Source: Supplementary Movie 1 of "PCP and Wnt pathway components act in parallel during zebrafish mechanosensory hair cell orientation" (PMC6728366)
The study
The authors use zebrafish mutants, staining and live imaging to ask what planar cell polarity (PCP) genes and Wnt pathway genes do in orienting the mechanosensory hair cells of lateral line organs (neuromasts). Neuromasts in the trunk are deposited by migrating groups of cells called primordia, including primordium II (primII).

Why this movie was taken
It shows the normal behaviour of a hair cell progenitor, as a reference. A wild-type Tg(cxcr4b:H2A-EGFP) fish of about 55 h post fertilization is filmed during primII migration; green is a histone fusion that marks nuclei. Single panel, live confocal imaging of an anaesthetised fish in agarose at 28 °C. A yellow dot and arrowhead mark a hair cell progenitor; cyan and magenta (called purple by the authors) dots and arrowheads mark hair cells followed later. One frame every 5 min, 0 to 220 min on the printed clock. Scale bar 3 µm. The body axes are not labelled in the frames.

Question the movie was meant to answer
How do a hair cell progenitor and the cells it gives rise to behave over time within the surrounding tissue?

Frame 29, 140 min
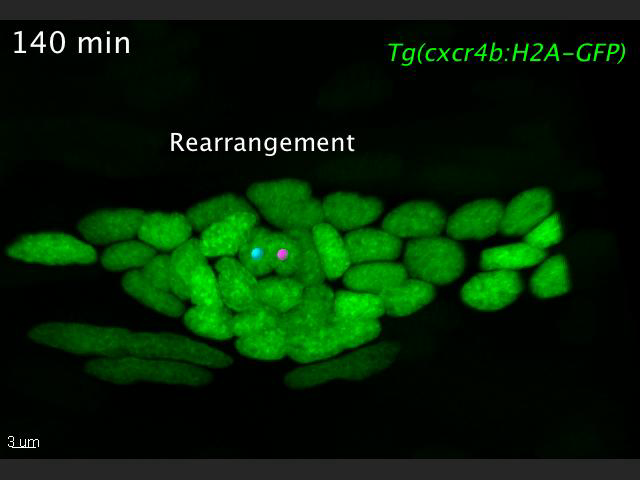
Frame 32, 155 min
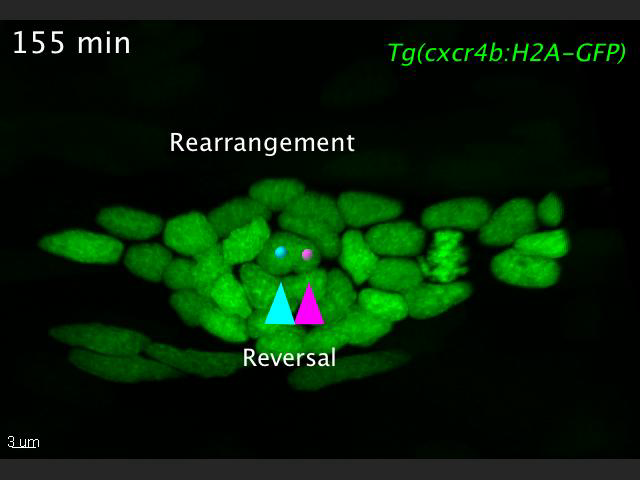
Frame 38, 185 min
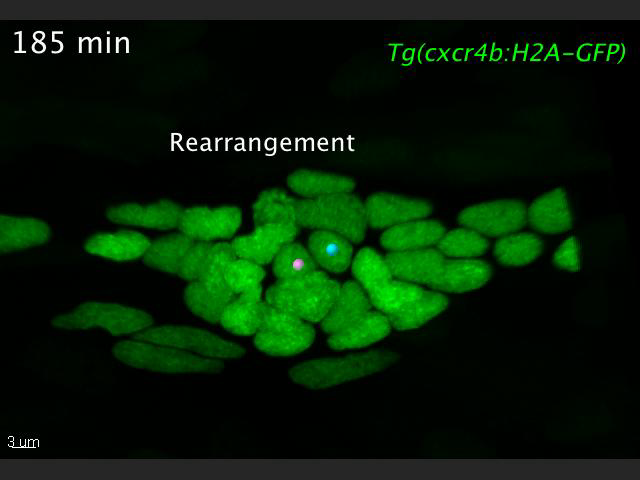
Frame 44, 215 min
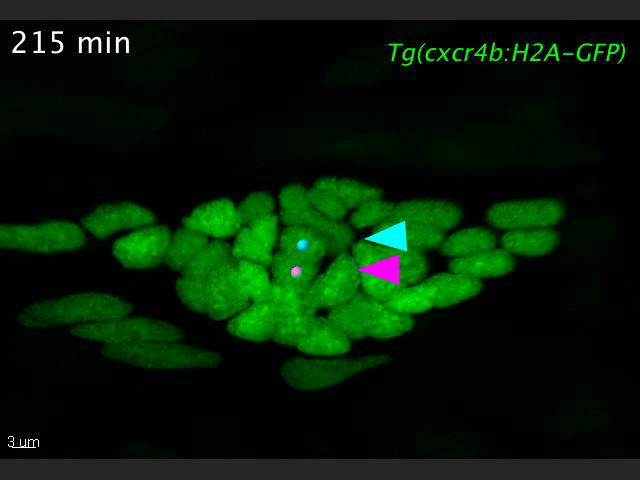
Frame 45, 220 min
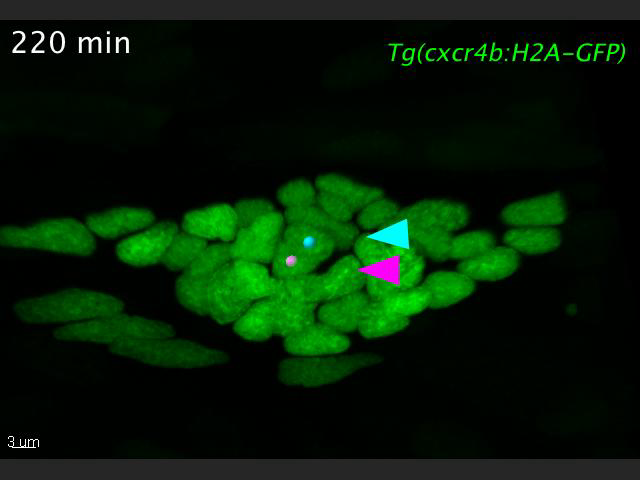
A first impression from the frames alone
The decisive exchange depends on which nucleus is which at one moment; unlabelled, it resembles another return swing. Seen: at 155 min the magenta-marked sister leads and the pair lies almost along primII. At 160 min the two track points nearly coincide. At 165 min the pair lies almost along the axis again with the cyan-marked sister leading, then tilts steadily until it lies nearly across primII by 205-215 min. Inference: if identities are ignored, the joining line changes by only about 20 degrees between 155 and 165 min, then drifts much like the return swings at 75-105 and 115-130 min. With the labels, the pair turns by well over 150 degrees in the same 10 min. The lasting swap may be real, but a single label error at 160 min would turn the movie into rocking with a return to the birth order. My notes accepted the swap while saying it rested on tracking; they did not point out that the label-free path is smoother without it. This is a test of the evidence, not a claim that the authors are wrong.

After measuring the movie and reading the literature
Sister-cell swap film has two ambiguous steps
In one film of one pair, two newborn sensory cells are shown trading places in a step that cannot be proven from the picture alone; an earlier step is equally doubtful, and linking the cells by shortest movement through both still ends with the sisters exchanged, though not decisively.

The test that would settle this, blind re-tracking in the original stacks, could not be run; what follows concerns one pair in one projected film.

After a hair cell progenitor divides, its two daughters often trade places before they mature. This film is the paper's reference example. The reader asked whether the trade is visible in the cells or only in the coloured labels.

The observation holds. At 155 min the labelled axis points at -4°, at 160 min the spots lie 8.4 px apart, and at 165 min the axis is at -164°. Ignoring identity, the line turns by only 20° over those ten minutes; with identity it turns by about 200°. At 160 min the two nuclei form a single round outline. Brightness and nuclear size perform at chance where identity is not in doubt (17/35 and 18/35). The step does rest on the labels.

The conclusion drawn from it is only half right. There is a second such step, at 130-135 min: 115° with the labels, 65° the other way without them. Linking by shortest movement matches the authors at 36 of 38 steps and disagrees at exactly these two; outside them it never fails, even at 20 min sampling (27 of 27). The two disagreements cancel, so this path ends with the sisters exchanged, at the same net +133° as the authors' tracks. The reader's rocking path trusts the authors at 130-135 and distrusts them at 155-160, and was the cheapest under none of four motion models.

This does not prove the reversal. If smooth velocity is favoured, a different path, with an error at 130-135 only and the exchange around 160 min real, also returns to birth order and ties or slightly wins. Position jitter of 4 or 6 px lowers agreement with the authors to 80% or 63%. The authors' own labels cost more movement than relinking in every model tried; they may nevertheless be right, because depth was probably available to them.

The size of the jump is partly projection. If the nuclei stay a fixed distance apart, the labelled step needs at least 56-86° in 3D, against at least 31-52° unlabelled.

The outcome is ordinary. The paper reports rearrangement in 60.8% of 23 wild-type pairs. A later paper found rocking then exchange in 57%, rocking only in 40% and rolling back in 3%; another found inversion in about half. No identity check was found in the source, and no other film opened follows sister nuclei.

My judgement is a real final exchange at about 75%, with its moment and turning sense open. Re-tracking should cover 125 to 170 min, not only 150 to 170.

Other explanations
1. Labels all correct, passages over or under one another in depth: about 45%, included in the 75%. For: fused round silhouette, and the cyan spot drawn over the magenta at 160 min. Against: needs the largest turns of the film, and every motion cost tried is worse than relinking (for example 6780 against 5073). Its probability rests on trust in the authors' access to depth.
2. Two label errors that cancel (130-135 and 155-160): about 30%, included in the 75%. For: lowest motion cost with no or half velocity, and shortest angular path (669 against 876°). Against: depth was available to the authors.
3. One error at 130-135 only, with the exchange around 160 min real, ending in birth order: about 12%. For: ties with rival 2 at half velocity and slightly beats it at full velocity. Against: worse with no velocity term.
4. Reader's rival, one error at 155-165 min, so the pair rocked and returned: about 10%. For: rocking without exchange occurs in 40% of pairs, and its angular path, 718°, is shorter than that of the labels. Against: it accepts the authors' weak link at 130-135 while rejecting the one at 155-160; it was the cheapest path under none of the four velocity settings, all of which relink at 130-135.
The remaining 3% is for other combinations.
Nuclear brightness and size cannot decide: nearest-ratio matching recovers known identities at 17/35 and 18/35 unambiguous steps, which is chance. Both cues nominally favoured the authors' labels at both doubtful steps, which carries no weight (from).

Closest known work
Nearest: PMC7806267 (passages opened). Defines Rock (90 min mean) then Roll (75 min mean); 57% roll, 40% only rock, 3% roll back, n = 67 wild-type pairs; stacks every 3-6 min. Same: rocking, then exchange, or return to birth order. Differs: no test, in the passages read, of how the outcome depends on identity at one frame.
PMC10259515 (passages opened): manual tracking every 200 s; inversion means at least 90°; about half invert; onset typically about 100 min after birth; sisters closest and the pair most circular during active rotation; both turning senses about equally frequent. Same: a close, round pair during turning; the relinked onset here is about 100 min after division. Differs: no identity-ambiguity analysis found in the passages read.
The 2011-2012 descriptions cited there were not found as open papers.
Left as new: only the technical point that this one film has two weak identity links.

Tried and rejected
Nuclear brightness and far-side radius as identity cues: chance level on known steps. Silhouette segmentation leaked in some frames (areas above 3300 px at 125, 140 and 155 min), and at 130 min its aspect ratio was 1.51 rather than round; only the 160 min roundness, also seen by eye, is used. Spot colour as a depth cue depends on rendering and was not used. My first statement that one error at 130-135 min was only 3% likely did not survive the velocity test. A repeated or spliced frame is not suspected: neighbouring nuclei and dividing cells progress through these frames (a check and supplied sheets).

